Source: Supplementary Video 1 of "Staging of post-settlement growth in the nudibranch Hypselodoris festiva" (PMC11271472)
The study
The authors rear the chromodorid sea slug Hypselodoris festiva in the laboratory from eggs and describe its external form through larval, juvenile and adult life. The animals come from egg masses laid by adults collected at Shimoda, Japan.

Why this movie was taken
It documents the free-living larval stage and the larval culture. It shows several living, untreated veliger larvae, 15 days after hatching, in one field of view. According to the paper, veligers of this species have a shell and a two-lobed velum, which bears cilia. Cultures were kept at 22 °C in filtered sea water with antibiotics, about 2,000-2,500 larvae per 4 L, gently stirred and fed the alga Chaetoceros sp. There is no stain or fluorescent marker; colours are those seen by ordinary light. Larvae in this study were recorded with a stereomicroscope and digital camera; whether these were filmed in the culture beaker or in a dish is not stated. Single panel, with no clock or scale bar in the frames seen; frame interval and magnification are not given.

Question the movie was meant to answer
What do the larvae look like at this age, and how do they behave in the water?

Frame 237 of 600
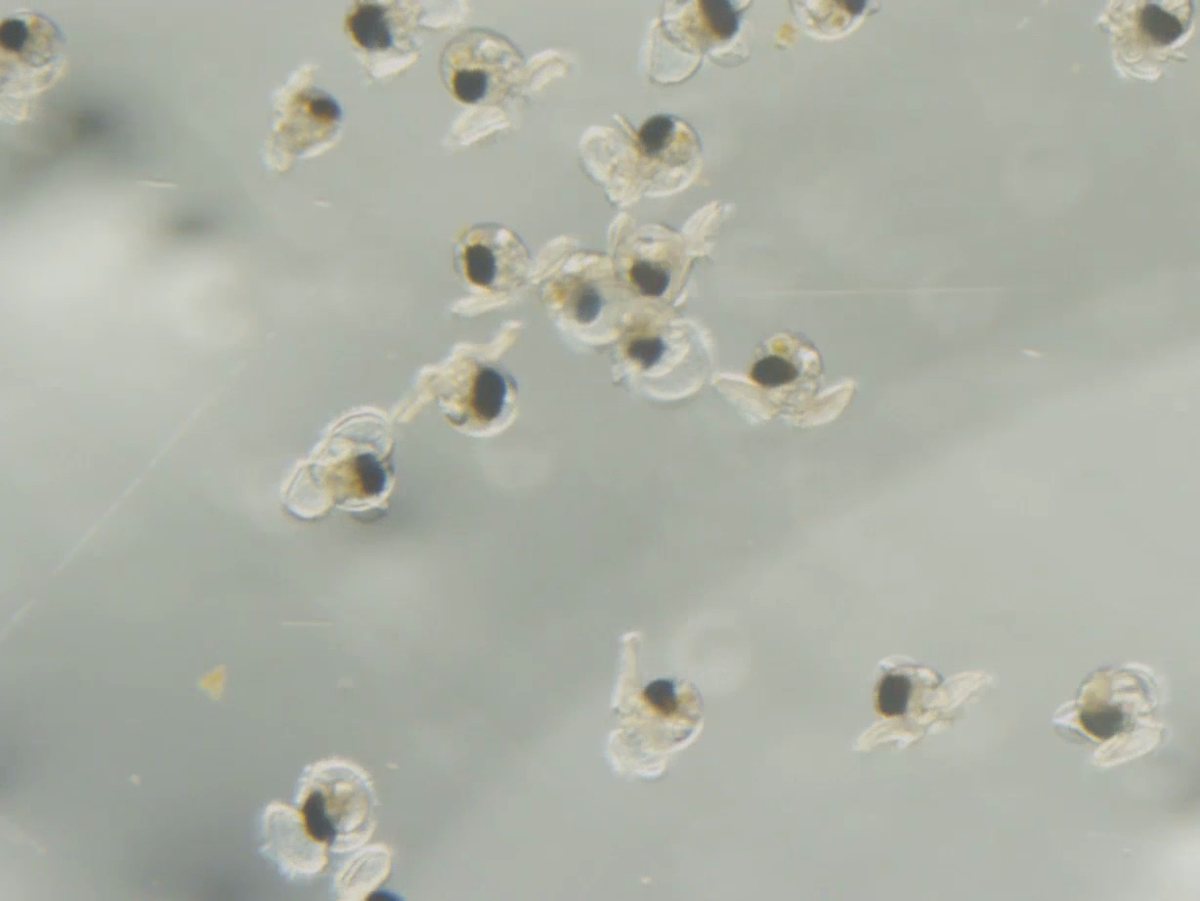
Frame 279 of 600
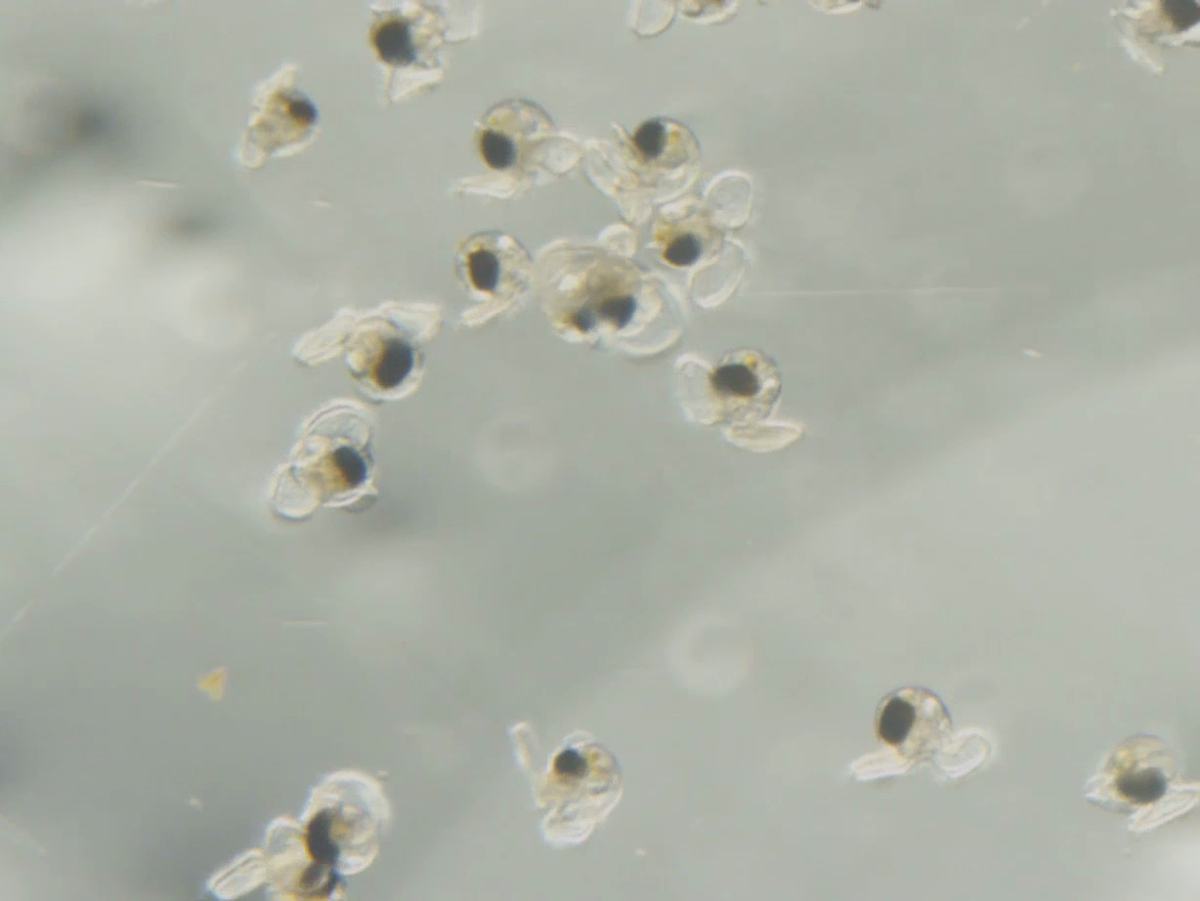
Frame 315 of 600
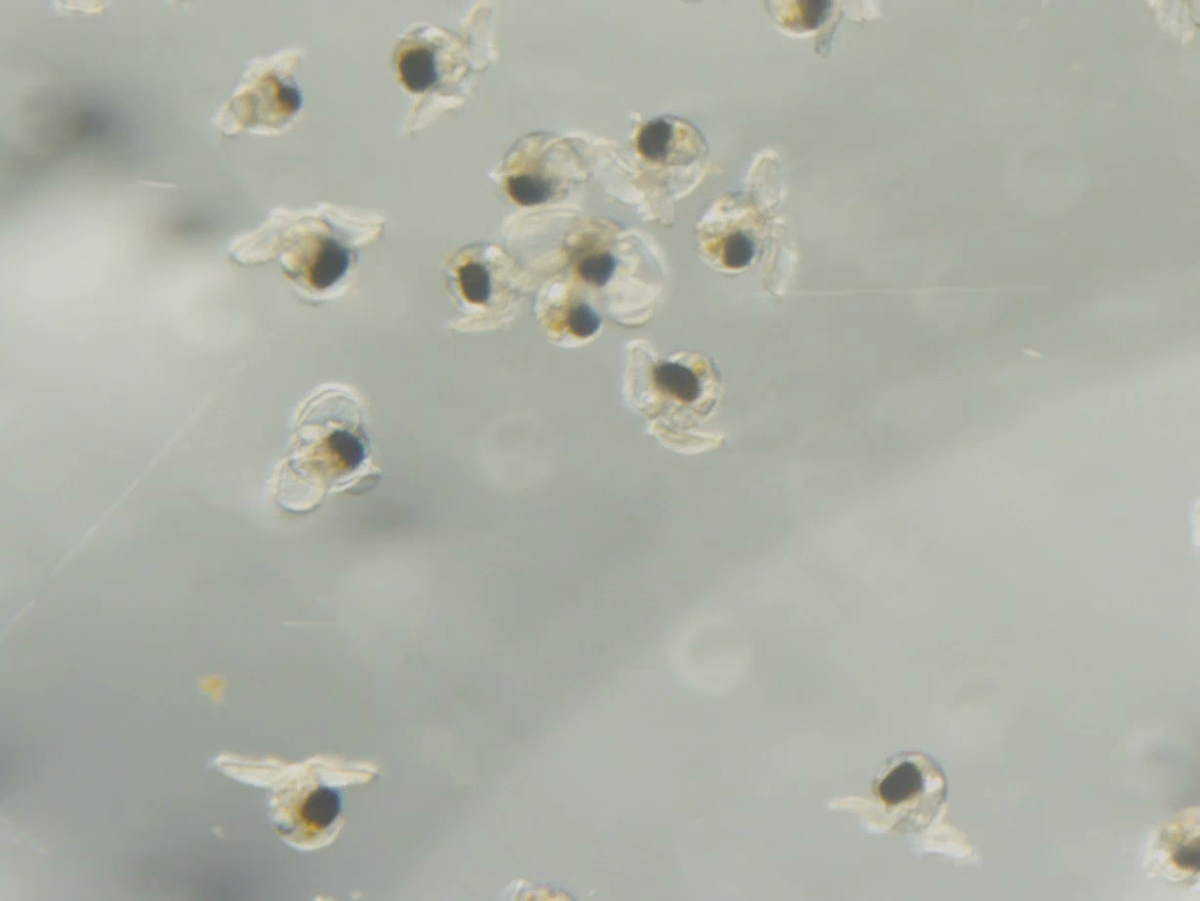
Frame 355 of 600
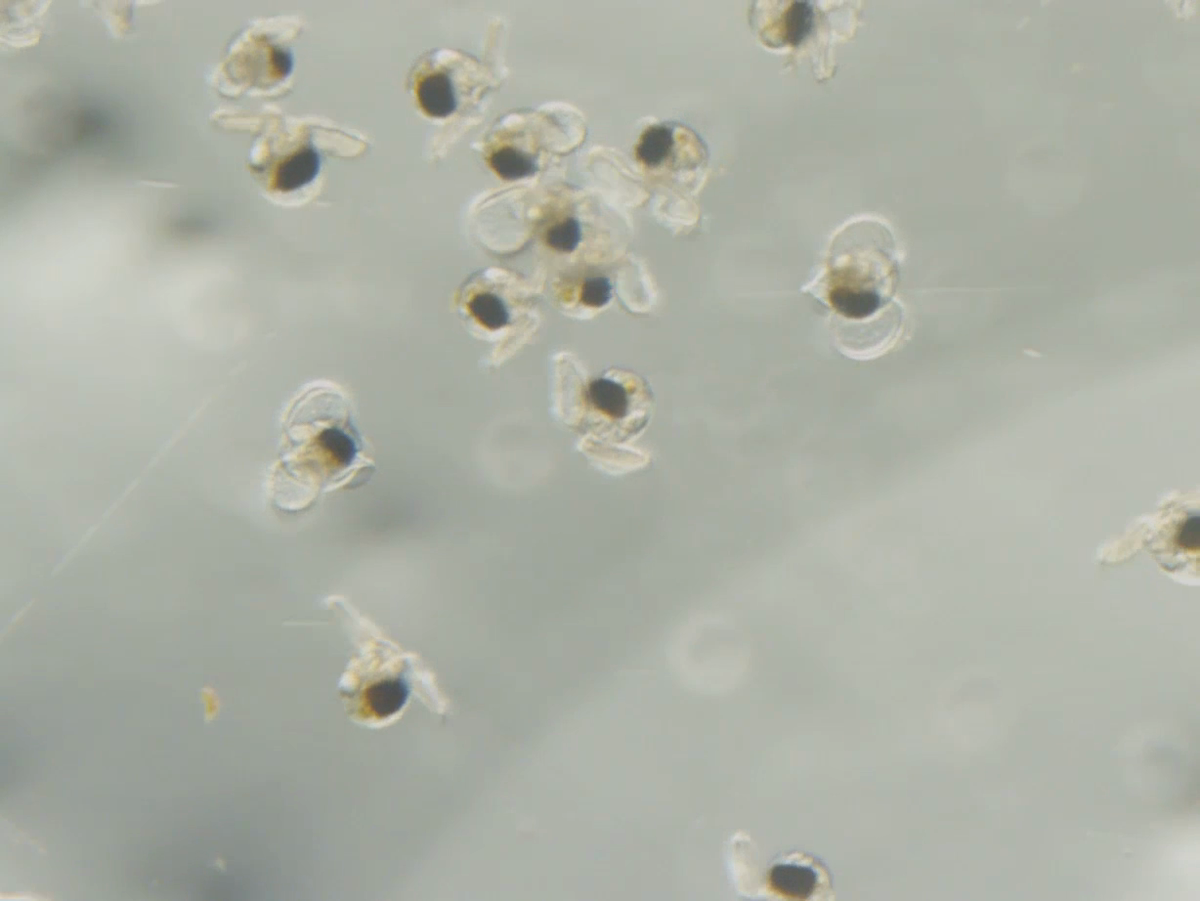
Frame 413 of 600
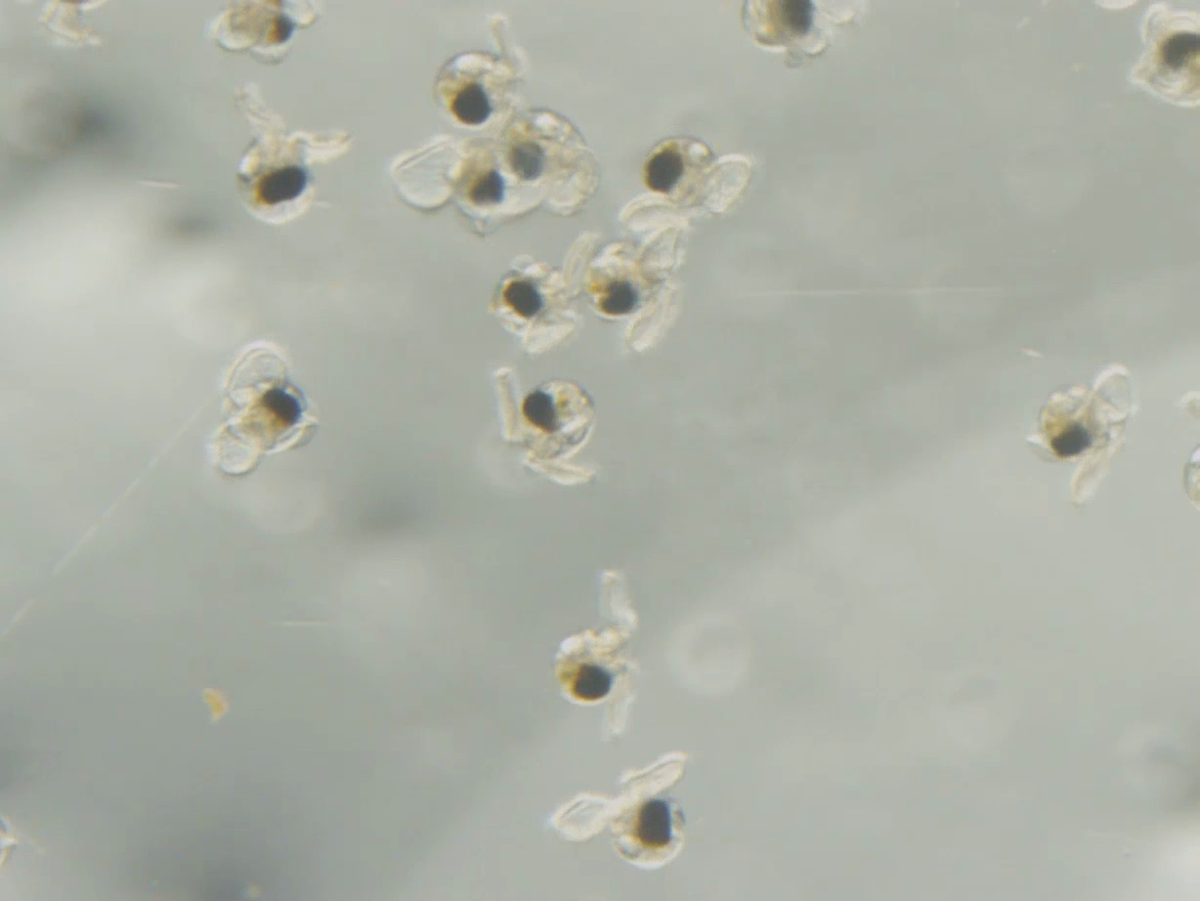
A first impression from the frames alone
One veliger appears to swim a nearly closed clockwise loop, its velum facing turning with the path. Seen: this larva faces and travels right and down (frames 223-325), left along the lower edge (342-393), up (411-462), then right (473-567) toward where it began. The loop is roughly four to five shell widths across, and shell and both lobes keep turning in the same sense. The notes treat these parts as separate animals or separate steering events. Inference: a sustained turning bias, such as unequal thrust from the two lobes, would close a path into a circle. A helix seen nearly end-on, or circling near a surface, would look similar. The free clump shifts less than one shell width, which argues against a strong vortex. The larva is partly cut off at the lower edge around frames 376-393, so its identity there rests on continuous position and heading.

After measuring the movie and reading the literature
One sea-slug larva swims most of a circle
One of 18 measurable sea-slug larvae turned clockwise through about 310 degrees, its swimming lobes leading wherever both could be seen, while the others turned less and in both directions, so this is one larva's turn, not a general habit, and its cause is untested.

A nudibranch veliger pulls itself along with two ciliated velar lobes, so it is expected to travel the way the lobes face (established knowledge). Does one larva in this crowd really swim a loop, and does that mean a built-in turning bias?

The turn is real, in 1 of 18 measurable tracks; the next largest excursion is 163 degrees. The larva is followed without a break by its dark digestive gland, even along the lower edge, and was visible from the first frame rather than hidden. From frame 237 to 584 its travel direction turns about 310 degrees clockwise. Body rotation matches, about 310 degrees over frames 237-566, with no weakly matched step, and the lobes point along the path within about 25 degrees by eye wherever both are visible. It is not a closed loop: the end stays about 2.5 shell widths from the start, and the arc is about six by five shell widths.

The cause is untested: cilia, thrust and depth are not resolved, and no tracer lies beside the loop. What the film does show is that a shared whirlpool is unlikely. Another larva in the same lower region rotated 120 degrees the opposite way in frames 59-308. A neighbour crossing the same spot less than 50 frames earlier moved almost at right angles, and while this larva rotated about 140 degrees the neighbour rotated about 19 the other way. On the other side, some larvae do move in a clockwise sense around the area and the two neighbours run parallel at frames 505-535, so weak local flow remains possible. A shallow helix seen end-on is less likely, since the same face stays to the camera in roughly constant focus, but one view cannot exclude it. The paper says many larvae adhered to the water surface, so confinement may flatten the path.

A constant turning bias is poorly supported. The larva turned at less than half this rate earlier in the film, speed varies almost twenty-fold and one run is nearly straight. Among the 18 tracks, 7 turn net clockwise, 4 anticlockwise and 7 hardly at all. A left turn in body terms is my inference from Supplementary Fig. S3A.

The paper says only that larvae swim actively. Lobe-controlled, variable swimming is reported for Crepidula veligers (PMC3867405), and helical or more complex active turning for larvae generally (PMC12752507). What is left is a measured example in one animal; no other movie can repeat it. Interest is low.

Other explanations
1. Vortex or stirring (about 6%). For: several clockwise tracks, larvae at the left moving up while this one moves down at the right in frames 310-325, and this larva and a neighbour moving nearly parallel at 505-535. Against: a larva that began at the lower edge near (800,892) and crossed the same lower region rotated 120 degrees ANTIclockwise in frames 59-308; at frame 457 this larva moves at (0.9,-5.3) px/frame where a neighbour 26-44 frames earlier moved at about (4,1); at frame 460, 117 px apart, they move at (1.2,-5.3) and (3.6,-0.5); in about 400-535 the neighbour rotates -19 degrees and this one +140. An orange particle about 400 px away wanders within about 30 x 45 px, too far to rule out weak local flow.
2. Low-pitch helix seen end-on (about 10%). Against: no roll, no clear defocus, less than one turn. Not excluded if one face always points to the camera.
3. Confinement at the water surface or a wall, as a contributor (about 30%, compatible with the main reading): the paper says many larvae adhered to the water surface; depth unknown.
4. Deflection by the neighbour it overlaps at 430-460 (minor): more than half of the turn preceded it.
5. Identity swap: rejected.

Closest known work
Nearest: PMC3867405 (opened at keyword passages): freely swimming Crepidula fornicata veligers tracked; high control of velar lobe extension and orientation, one larva swam up with one lobe extended. Same: lobe-controlled, variable swimming. Differs: another gastropod, speed rather than turning.
PMC12752507 (opened at keyword passages): many larvae swim helically with varied angular velocity or in more complex patterns; Crepidula veligers actively vary direction and speed in still water. Differs: species, turbulence tank. It cites Maciejewski 2019 on helical swimming in oyster larvae (not opened).
PMC7017327 (opened): review of ciliary control, including veliger velar arrest; possible mechanism, no path.
PMC3794946 (not opened, abstract only): ciliates trapped at the water-air interface; distant.
Left as new: only a measured example of one arc in one Hypselodoris larva.

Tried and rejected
Closed loop: rejected, about 2.5 shell widths open. Vortex as sole cause: rejected. Passive specks as tracers: nearly all were lobe edges or fixed dust; only the orange particle was usable. Handedness: first count mixed merged and poorly registered tracks; redone with low-correlation and merged steps removed, 7 clockwise, 4 anticlockwise, 7 within 30 degrees of 18; no bias claimed. Gland side does not predict turn direction consistently by eye. The tracker fails after about frame 578, where two larvae overlap. First script ran out of memory.

